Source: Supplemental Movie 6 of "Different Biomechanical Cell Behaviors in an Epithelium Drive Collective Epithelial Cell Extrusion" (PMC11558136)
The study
The authors mix epithelial cells that differ in mechanical properties and in the level of the polarity kinase aPKCi, and film how the mixed monolayers behave over time in culture.

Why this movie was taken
It tests the role of cell proliferation. MCF-10A human mammary epithelial cells were mixed with 10% MDCKII dog kidney cells carrying doxycycline-inducible GFP-aPKCi, and treated for 1 h with mitomycin C, which blocks proliferation; the movie is described as one day post-seeding. Single panel, phase contrast only; GFP is shown in a separate movie, so no colour marks the cell types here. One frame every 10 min, 209 frames (about 35 h if none were skipped). No clock is printed. Scale bar 100 µm.

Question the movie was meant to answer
How do the two cell types arrange themselves, and how do cell shapes and positions change over time, when proliferation is blocked?

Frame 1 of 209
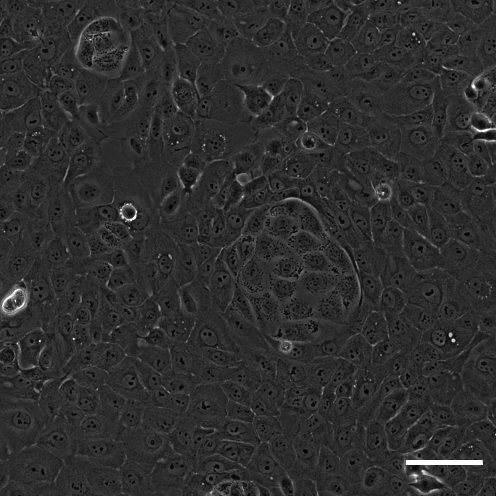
This is a confluent mixed epithelium in which two cell types share one sheet but have already separated into distinct territories. Nothing labels them here, but the cells packed with dark perinuclear granules are probably the MDCKII minority. The broad, thin cells around them, with clear nuclei and prominent nucleoli, are probably MCF-10A. Epithelial cells hold neighbours through cadherin junctions while actomyosin tensions those contacts, so differences in adhesion or cortical tension can drive sorting. The polarity kinase aPKCi can shift that balance by acting on junctions and contractility.

The central island holds roughly 20 granular cells. Its smooth, convex outline and bright rim suggest a taut boundary and a step in height, and the MCF-10A cells alongside it lie stretched around its edge. A compact island of a few cells sits apart, others are cut off by the field edges, and small granular groups remain flat among MCF-10A. The islands may reflect sorting, clonal growth before treatment, or clumped seeding; one frame cannot separate these.

Mitomycin C crosslinks DNA and blocks division, so later changes should come mainly from movement, shape change and cell loss. A few rounded, refractile cells, one blebbing, are probably dying or detaching. Thin, spread cells around apparent gaps suggest the sheet still has room to rearrange.

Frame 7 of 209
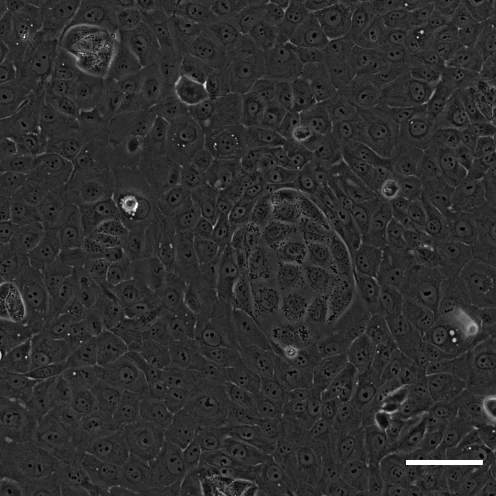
Division is still running in this sheet. Beside the central island, one clear, MCF-10A-like cell pulls in its edges, rounds up, splits in two and flattens again within about 40 min. A second, further from the island, divides with its two daughters still dark and only partly spread. Mitotic rounding uses cortical actomyosin and osmotic pressure, and daughters then rebuild their spread contacts. These cells may have already passed DNA replication when treated, or the block may be incomplete. A mislabelled untreated movie is less likely, because the companion GFP recording listed for the mitomycin experiment shows this same field.

The refractile body at the field edge that I grouped with dying cells has flattened into granular, MDCKII-like tissue, so it was not dying. The blebbing cell remains rounded.

The central island stays cohesive and shifts only slightly, with no clear mixing across its border. The smaller island changes from round to angular and notched, so its boundary is being remodelled, probably by shifting tension or spreading of its own cells.

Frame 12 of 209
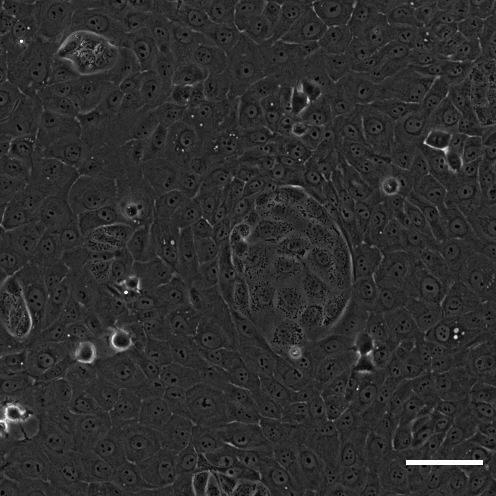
Both cell types are still dividing. The early-rounding MCF-10A-like cell above the central island splits and its daughters flatten within about 30 min. A clear cell below the island's flank rounds, cleaves and pulls apart over a similar time, and others across the sheet are rounding or cleaving. Two neighbours below and left of the island round almost together, perhaps sisters with matched cell cycles. On the island's left flank, a small border cell rounds and cleaves within about 30 min; the companion GFP recording shows GFP-aPKCi there, so it is an MDCKII cell. The bright bodies beside it end up against one daughter. Cells already past DNA replication when treated, or an incomplete block, could explain such frequent division.

Each mitosis briefly pulls in, then returns, cell area, so division can loosen local packing and help neighbours shift. The central island nonetheless keeps its smooth border. The smaller island changes from upright to broader, while keeping a notch, which suggests continued contractile remodelling rather than dispersal. The earlier blebbing cell loses its bright halo and now sits as a dark sphere against a neighbour's nucleus, so it may be being taken up by that neighbour.

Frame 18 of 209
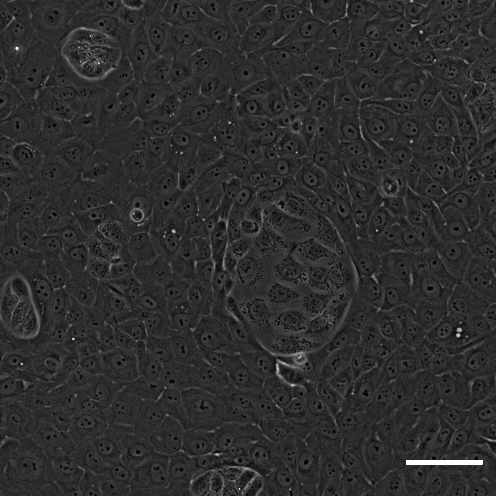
The MDCKII-like islands are rounding up and smoothing their borders, as expected when tension along the boundary with the MCF-10A-like cells outweighs the pull of mixing. The small upper island fills in its notch and becomes nearly round, the group at the lower field edge changes from angular to domed, and the central island's tapered lower end becomes a smooth curve. Contractile actomyosin at the interface, stronger cohesion within the islands, or both could do this. The small flat granular group also looks more compact, perhaps an early stage of the same process.

The paired neighbours below and left of the central island both divide within about 10 min of each other, and their daughters are largely spread 20 min later. A second left-border cell, GFP-positive in the companion recording and therefore MDCKII, shows separated chromosome masses and is cleft about 10 min later. Few cells are rounded by the end, so the earlier burst was probably a chance cluster or partly synchronous; a delayed drug effect is possible but unproven. The earlier blebbing cell has become a smooth refractile sphere pressed against a neighbour's nucleus, which fits a dead cell being engulfed.

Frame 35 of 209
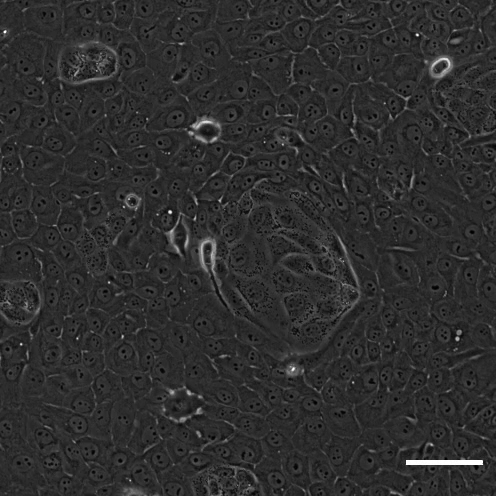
The MDCKII-like islands keep their cells together but not a fixed shape, so the rounding I described earlier was one phase of a fluctuating boundary, not steady progress. Over nearly 3 h the upper island goes from round to upright, tilts, then lies broad and blocky, while the central island becomes angular, with straight sides meeting at a corner. Local pulling by island cells and pushing by MCF-10A-like neighbours probably compete with interfacial tension. The bright rims of the left and lower groups also weaken, suggesting flattening, and the small granular group does not compact further.

Inside the central island, a granular MDCKII cell rounds within about 20 min, cleaves by about 40 min, and its two daughters spread back among their neighbours within the next hour. So the island's interior, as well as its border, still contains cycling cells.

MCF-10A-like cells keep dividing throughout, with new cells rounding at the end, so no block is evident yet. One at the island's flank rounds while trailing a long, thin process along the border. The refractile body below the island persists without spreading, favouring death over division.

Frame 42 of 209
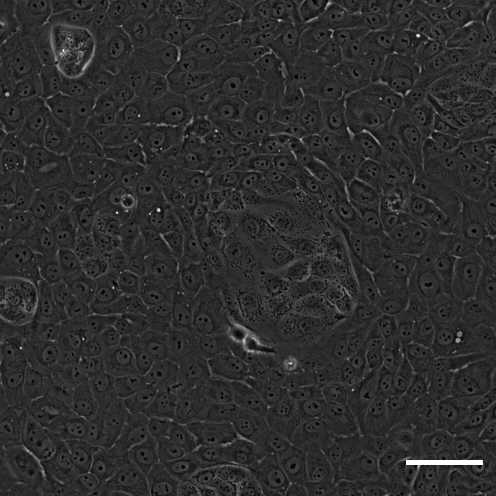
MCF-10A-like cells keep cycling quickly through mitosis, supporting active proliferation in this movie. Above the central island, one rounds, cleaves and largely flattens within about an hour. Left of the island, another separates into two daughters that spread within about 40 min. At the lower left flank, a thin cell pressed along the border shortens, rounds into a bright sphere and begins splitting about 10 min later, so even cells confined there can enter mitosis. The "trailing process" I described was therefore probably at least partly a separate spindle-shaped neighbour, though the outlines are too close to be certain.

The central MDCKII-like island stays cohesive while its own cells slide and change shape. Its pointed corner becomes blunter and its left border flatter, probably as local tension redistributes and the squeezed neighbours leave or spread. The upper island shifts away and tapers from blocky to teardrop-shaped without shedding cells, so its cohesion again outlasts its changing shape.

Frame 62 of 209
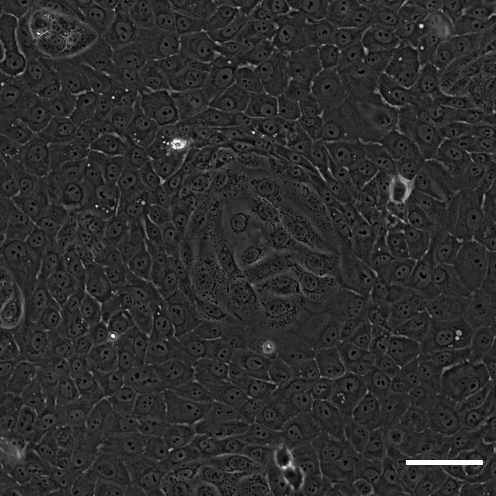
The central MDCKII-like island spreads and rearranges internally while its membership stays segregated. Its bright, angular flank softens, its cells flatten, and granular cells along the left border lengthen parallel to it. Inside, cells slide past one another and develop broad clear lamellae with bright ridges between them, so junctions appear to be remodelling without breaking cohesion. Active crawling and relaxation of boundary tension could both contribute.

The island, neighbouring small granular group and refractile body beneath it shift leftward, while bright debris on the far right stays put. This suggests local tissue flow rather than stage drift. The upper island turns from an upright teardrop through a blocky form to a broad one, again without shedding cells.

Several MCF-10A-like cells divide, three in one frame, and the pair pressed at the flank flattens within 30 min, so proliferation remains active. Above the island, one cell contracts into a granular, refractile mass over about 100 min without visible cleavage; it is probably dying, perhaps from crowding.

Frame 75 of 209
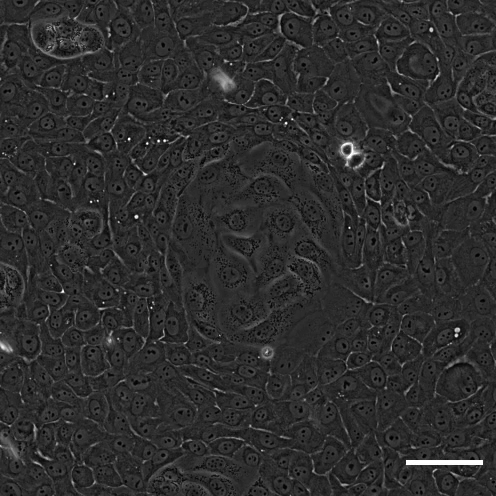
The central MDCKII-like island is spreading as a thin, cohesive sheet while its cells keep moving past one another. Its left, upper and lower borders advance modestly and its pointed right corner retracts. The spreading is probably driven by lamellar crawling and flattening, although cell growth could contribute. MCF-10A-like cells along the upper and right borders stay narrow and parallel to the interface, consistent with compression or shear, with no clear mixing.

Inside, one granular cell extends a broad, rounded lamella that persists for over an hour, then within about 20 min pulls into a triangle with concave sides. Such a switch probably reflects local actomyosin contraction against junctions that still hold. One cell at the right corner rounds briefly, but I cannot confirm that it divides.

Two more MCF-10A-like cells round and cleave within about 20–40 min, so proliferation continues. The refractile cell above the island sharpens into a sphere and disappears within the last 20 min, leaving granules behind. That supports death with detachment, and its neighbours show no lasting gap.

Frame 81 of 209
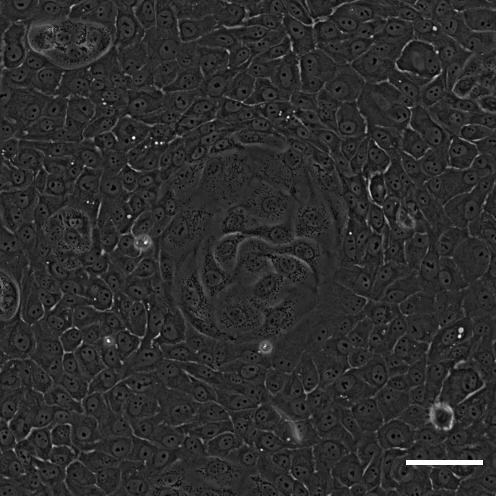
The central MDCKII-like island is reshuffling its interior quickly while its membership holds. Its outline changes little, but between its inner cells bright ridges bend, merge and reform within 10–20 min. Near the centre, a rounded cell appears to be squeezed into a narrow slit over about 40 min, then reopens as a low, elongated shape without leaving. The cells above it spread broad and flat, while those below pack together. Bursts of cortical contraction, passed through intact junctions to softer or crawling neighbours, probably drive this; the ridges may be overlapping lamellae or steps in height.

At the top border, a thin cell becomes outlined by a bright crescent, consistent with local compression. The upper island broadens and the lower edge group loses its bright rim and flattens, again without scattering.

I see no clear cleavage this hour. Refractile bodies appear left of the central island and beside the large cell far to its lower right; whether they are rounding, dying or settling cells is unresolved.

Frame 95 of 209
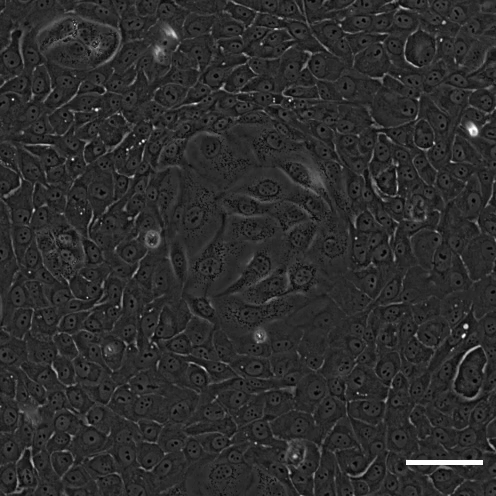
The central MDCKII-like island changes from a tightly coiled group to a stretched one while staying cohesive. Its inner cells begin with rounded, wrapping lamellae, pass through a lobed stage, and within about 90 min lie as long, roughly parallel cells with straight edges. They then fan out, with broad, thin sheets between spindle-shaped bodies. Straight, taut edges suggest that crawling cells pull on one another through intact junctions, probably lowering local packing as they spread.

The outline also loses its smooth arc: a granular cell pushes a rounded lobe out at the upper left, while narrow cells lie along the left and lower-left border. They look clear, but they carry the strongest GFP-aPKCi signal at the border in the companion recording, so they are MDCKII cells of the island's own rim, not MCF-10A. Their slender shape probably reflects stretching along the edge.

The ring-like body beside the large cell at lower right was a mitotic cell: it cleaves about 30 min in and its daughters have flattened within another hour. MCF-10A-like cells therefore still divide, though this is the only clear cleavage here, so proliferation is slowing, through crowding or a delayed drug effect. The refractile body left of the island persists without spreading, favouring a dead cell.

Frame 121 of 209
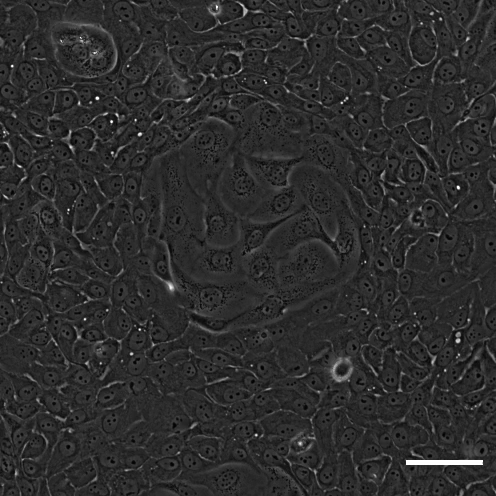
The central MDCKII-like island is gaining ground as a cohesive sheet. Over about 4 h its left border advances roughly 20–30 µm and its upper border also moves outward, with no division among its own cells, so cell spreading probably drives most of the gain. The narrow cells along the left and lower-left border move outward with it and stay strongly GFP-positive in the companion recording, so they are the island's leading MDCKII rim rather than compressed MCF-10A neighbours.

Inside, the stretched, parallel cells return within about 2 h to broad lamellae that curl around neighbours, then keep remodelling, so the stretched state was a passing phase. Crawling and contraction probably alternate while junctions hold.

The refractile body on the left vanishes as the island edge reaches it, consistent with a dead cell detaching. The upper island instead rounds up and compacts, perhaps through stronger boundary tension or piling up.

Three MCF-10A-like cells round and cleave within the first 2.5 h, two above the central island and one to its left, and another is rounded at lower right by the end. Division has become rare rather than stopped.

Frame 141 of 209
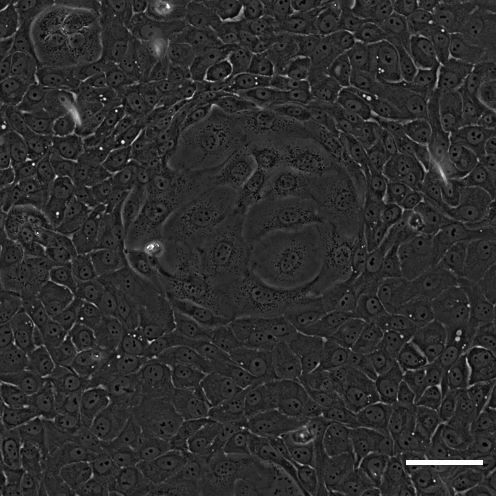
The central MDCKII-like island is redistributing its cells while staying cohesive. Its wedge-shaped inner cells pass through a stage of long ridges lying across the island, then over the last hour curl into broad, rounded lamellae. Crawling is probably pulling intact junctions into new arrangements. The left flank bulges outward, bending a narrow border cell into a crescent; that cell is GFP-positive in the companion recording, so MDCKII cells are pressing against one of their own rim cells. A notch filled with small clear cells opens beneath the upper left lobe. The lower edge draws in slightly, so this is local advance and retraction, not the uniform gain of the last interval.

The upper island becomes squarer, with bright ridges between its cells, so its compaction has not continued.

A refractile body settles on the left flank after drifting out of focus nearby, then travels with the tissue for over 2 h, consistent with a dead cell stuck to the surface. The rounded MCF-10A-like cell at lower right cleaves within 10 min and its daughters soon spread. Near the top of the field, another cell contracts into a granular, refractile mass over about 30 min, then lifts away, probably by dying. One MCF-10A-like cell contracts, then relaxes with its nucleus visible. With one clear cleavage in over 3 h, division is rare.

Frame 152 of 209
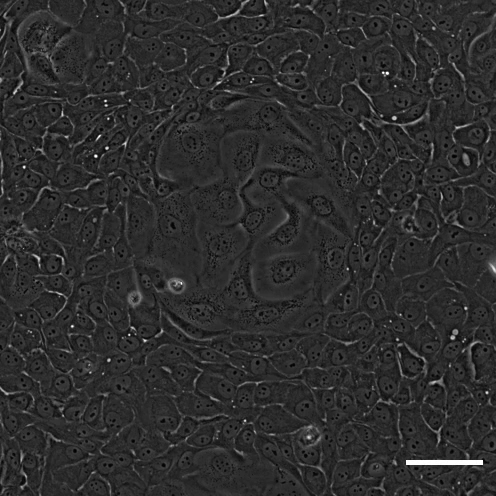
The central MDCKII-like island is shifting tension from its left border into its interior while keeping its members together. The GFP-positive rim cell that was bent into a crescent widens into a lens, then lies broad and flat. The granular cell beside it draws inward, and the island's lower edge moves slightly outward. Borders that met in a tight V at the lower left lose that pinch about 40–60 min in, so a local pull probably released there.

Inside, the broad rounded lamellae give way within about 80 min to elongated cells with zigzag bright edges, the kind of shape that contraction against intact contacts would produce. The notch beneath the upper left lobe stays narrow, without deeper invasion.

In the upper island, one granular cell flattens and spreads during the last 40 min until it loses its bright rim, leaving a notch where it meets its thicker neighbours. It stays attached, so the island spreads on one side without scattering. A new refractile ring at the lower left follows a blurred floating body, so it probably settled there; the earlier refractile cell still rides along the flank. I see no clear cleavage.

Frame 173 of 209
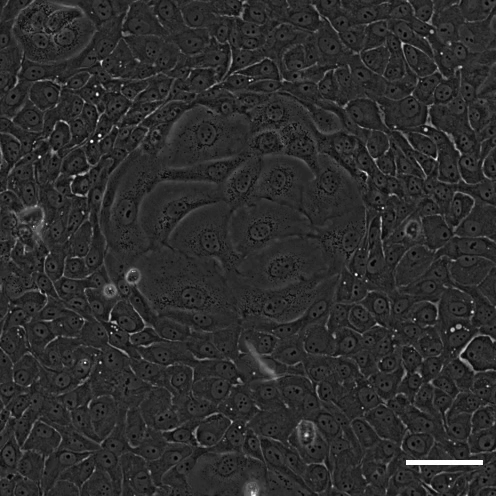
The central MDCKII-like island resumes its outward advance on the left, so the inward pull of the last interval was temporary. Over about 3.5 h its outer left border moves roughly 30 µm outward, while the granular cell inside advances further and squeezes the broadened MDCKII rim cell back into a thin crescent. The lower border draws up slightly. The zigzag inner edges break up within the first hour or so, then broad, curved lamellae form. Crawling and spreading probably dominate again, with junctions still intact and no clear invasion by MCF-10A-like cells. At the upper right, a narrow clear border cell opens into a teardrop in the last 40 min, as if local compression eased.

The upper island's spread cell draws back in and the group becomes a compact, ridged cluster, so its flattening was reversible.

The two refractile bodies move with the left flank and converge without spreading, consistent with attached dead cells carried by the tissue. Two MCF-10A-like cells at the upper right round within the first 30 min. One clearly splits into two by about 70 min, and the other leaves a bright sphere that flattens back into the sheet, probably also a division. Proliferation is therefore low but not abolished about 26 h into filming.

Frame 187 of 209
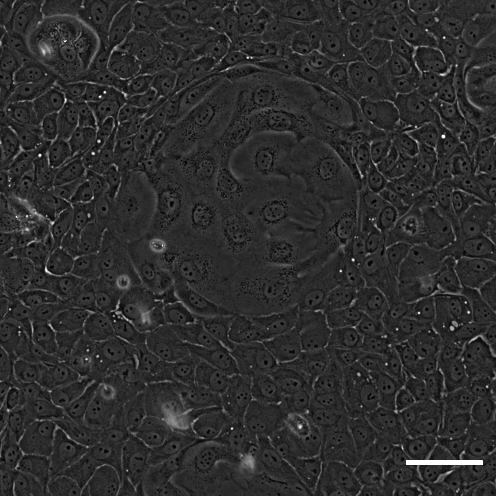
The central MDCKII-like island rearranges its left flank while spreading upward, so the outward advance in my last note was another reversible phase. From about 20 min in, the left granular cell's edge retreats roughly 60 µm, mostly within the first hour or so, and the neighbouring MDCKII rim cell reopens from a crescent into a lens. Because that rim cell fills much of the space, the island's outer border draws in by only about 25 µm. The top border gains about 30 µm, and the large cell at the upper left narrows along the rim. The outline becomes rounder, consistent with contraction transmitted through intact junctions and with rim tension.

Inside, the left lamellae flatten and fine folds appear toward the right, perhaps where a contracting cell tugs its neighbours. Clear cells at the lower left broaden beside the receding edge, without obvious intermixing.

The two refractile bodies follow the retreat but separate again, which fits attachment to different cells. The upper island compacts further. A bright-rimmed, dome-like group moves in at the far right, probably another MDCKII-like island. I see no clear cleavage.

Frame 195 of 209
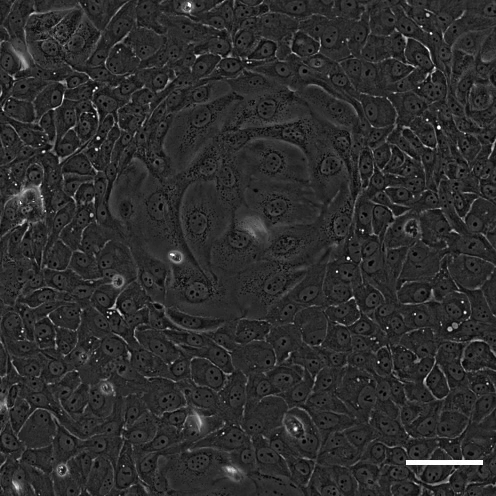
The central MDCKII-like island is renewing its lamellae while its membership holds. Within about 40 min, the upper left granular cell begins rounding its lower edge into a broad lobe, and an inner left cell throws a sharp, curved lamella over or against its granular neighbour. Both persist, so crawling across intact contacts probably drives this reshuffling. The top border slips back by roughly 20 µm as thin neighbours there widen, so its recent advance was partly reversible.

On the left, the MDCKII rim cell loses its sharp edge against the island and forms a rounded, outward-facing lobe instead. It thus switches from being squeezed by its own neighbour to crawling outward with it, which supports its place as a member of the island despite its few dark granules.

The upper island loses its bright rim mostly in the last 20–30 min and flattens into angular, clearly outlined cells, so its compaction was another transient phase, perhaps ended by tension release. The far-right group also loses its rim. I see no clear cleavage.

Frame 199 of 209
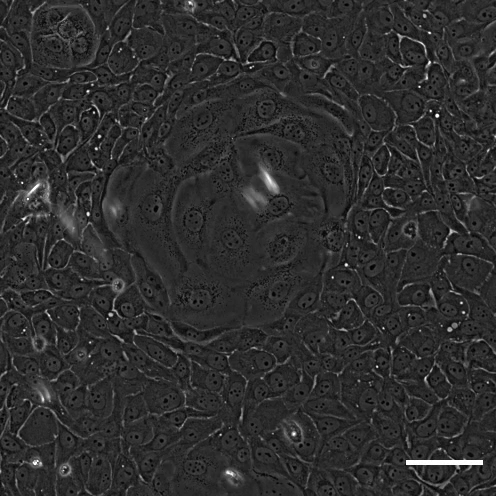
The central MDCKII-like island appears to lose a cell from its interior by extrusion. Where several inner cells meet near the top, a bright body appears abruptly about 10 min in, with neighbours' edges drawn toward it like spokes. It becomes a sphere, blurs as it lifts out of focus by about 30 min, and is gone from that spot 10 min later. The surrounding edges still converge on a point and no gap opens, so neighbours probably contracted and closed beneath a dying cell. A settling floating body is less likely, because it would not leave the borders gathered there.

The inner left lamella persists but its lower tail blunts, while the left border cell's pointed top broadens. The lower rim moves outward roughly 15 µm as the top slips inward. The refractile body on the left flank detaches in the last 10 min, favouring a dead cell.

The upper island rounds and regains its rim mostly within 20 min, so its flattening was also brief. I see no clear cleavage.

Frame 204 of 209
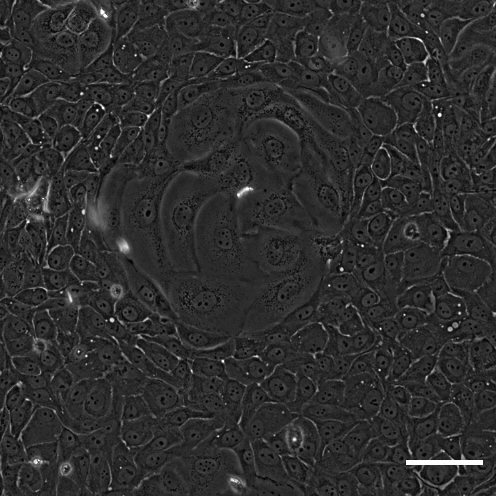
The central MDCKII-like cells line up their crawling. The inner left cell keeps its lamella, and from about 20 min the neighbour behind it raises another that persists, so the left half becomes nested, roughly parallel arcs whose leading edges face the left border. Shared orientation suggests that neighbours align protrusions through intact junctions, perhaps by pulling or by each lamella sliding over or under the next cell. The outermost rim cell is narrowed between this advance and the border, which moves only slightly, so most motion is internal. An upper inner cell also domes upward from about 30 min, while a granular cell at the right corner becomes squeezed.

The extrusion site stays closed: its borders meet at a small point and no nucleus returns there. Within 10 min a bright body settles about 60 µm away over other inner cells, where blurred bodies had just drifted past, and after about 30 min it appears as a thin crescent. It could be the extruded cell coming down again or unrelated debris; either way it does not mark a second extrusion.

The upper island loses part of its rim, and the lower edge group extends a rounded lobe. I see no clear cleavage.

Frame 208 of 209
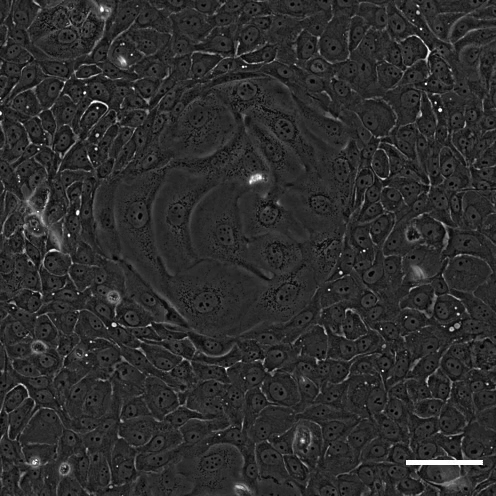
The central MDCKII-like island splits into two behaviours: its left half keeps crawling in step while its upper right is pulled taut. The nested left lamellae persist and creep slightly outward, squeezing the outermost rim cell further. The domed upper inner cell holds its curve for about 20 min, then within the next 20 min it is replaced by long, diagonal cell shapes converging on a point. The cell below draws into a concave-sided polygon, as expected if actomyosin contracts against contacts that hold. The bottom cell extends its upper edge inward beneath the arcs, and the squeezed granular cell at the right corner widens, probably as tension there eases.

The settled bright body stays in view and shifts with the cells under it, so it is now stuck to the surface, as a dead cell or debris. A bright streak drifting along the left border is gone within 40 min, while the refractile body just outside the lower left flank stays in place.

The upper island flattens into cells with radiating ridges. I see no clear cleavage or intermixing, so the territories remain separate even while their cells rearrange.

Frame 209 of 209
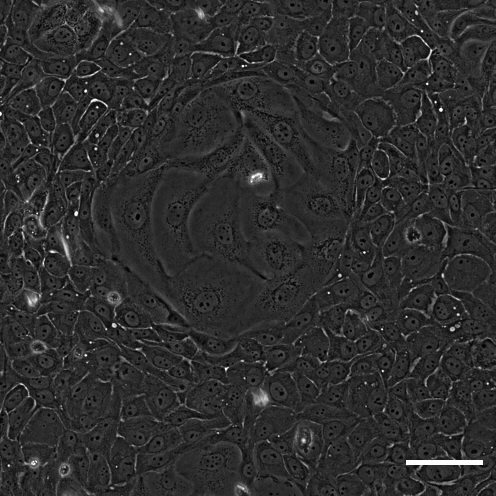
The central MDCKII-like island ends with its cells still crawling but its membership largely intact. Over these last 10 min the nested left lamellae keep their shape and the left border creeps only a few micrometres outward. The bottom cell's inner edge loses its bright ridge, probably as that contact flattens. On the right, one inner cell and one upper rim cell show clearer rounded edges, so lamellae are probably forming there too. The upper right cells still converge on their point, and the bright body stays beneath it. The upper island's radiating ridges thin to a simple three-way junction.

Across the movie, the granular territories persist through repeated cycles of spreading and contraction, so continuous division is not needed to maintain them; how they first formed remains unseen. Early divisions in both cell types rule out a complete block. MCF-10A-like cleavages then thin out and I see none after about 26 h, while the central island shows none after its first few hours and its cells grow very large. That fits a partial, delayed mitomycin effect, although crowding could also slow the MCF-10A-like cells.

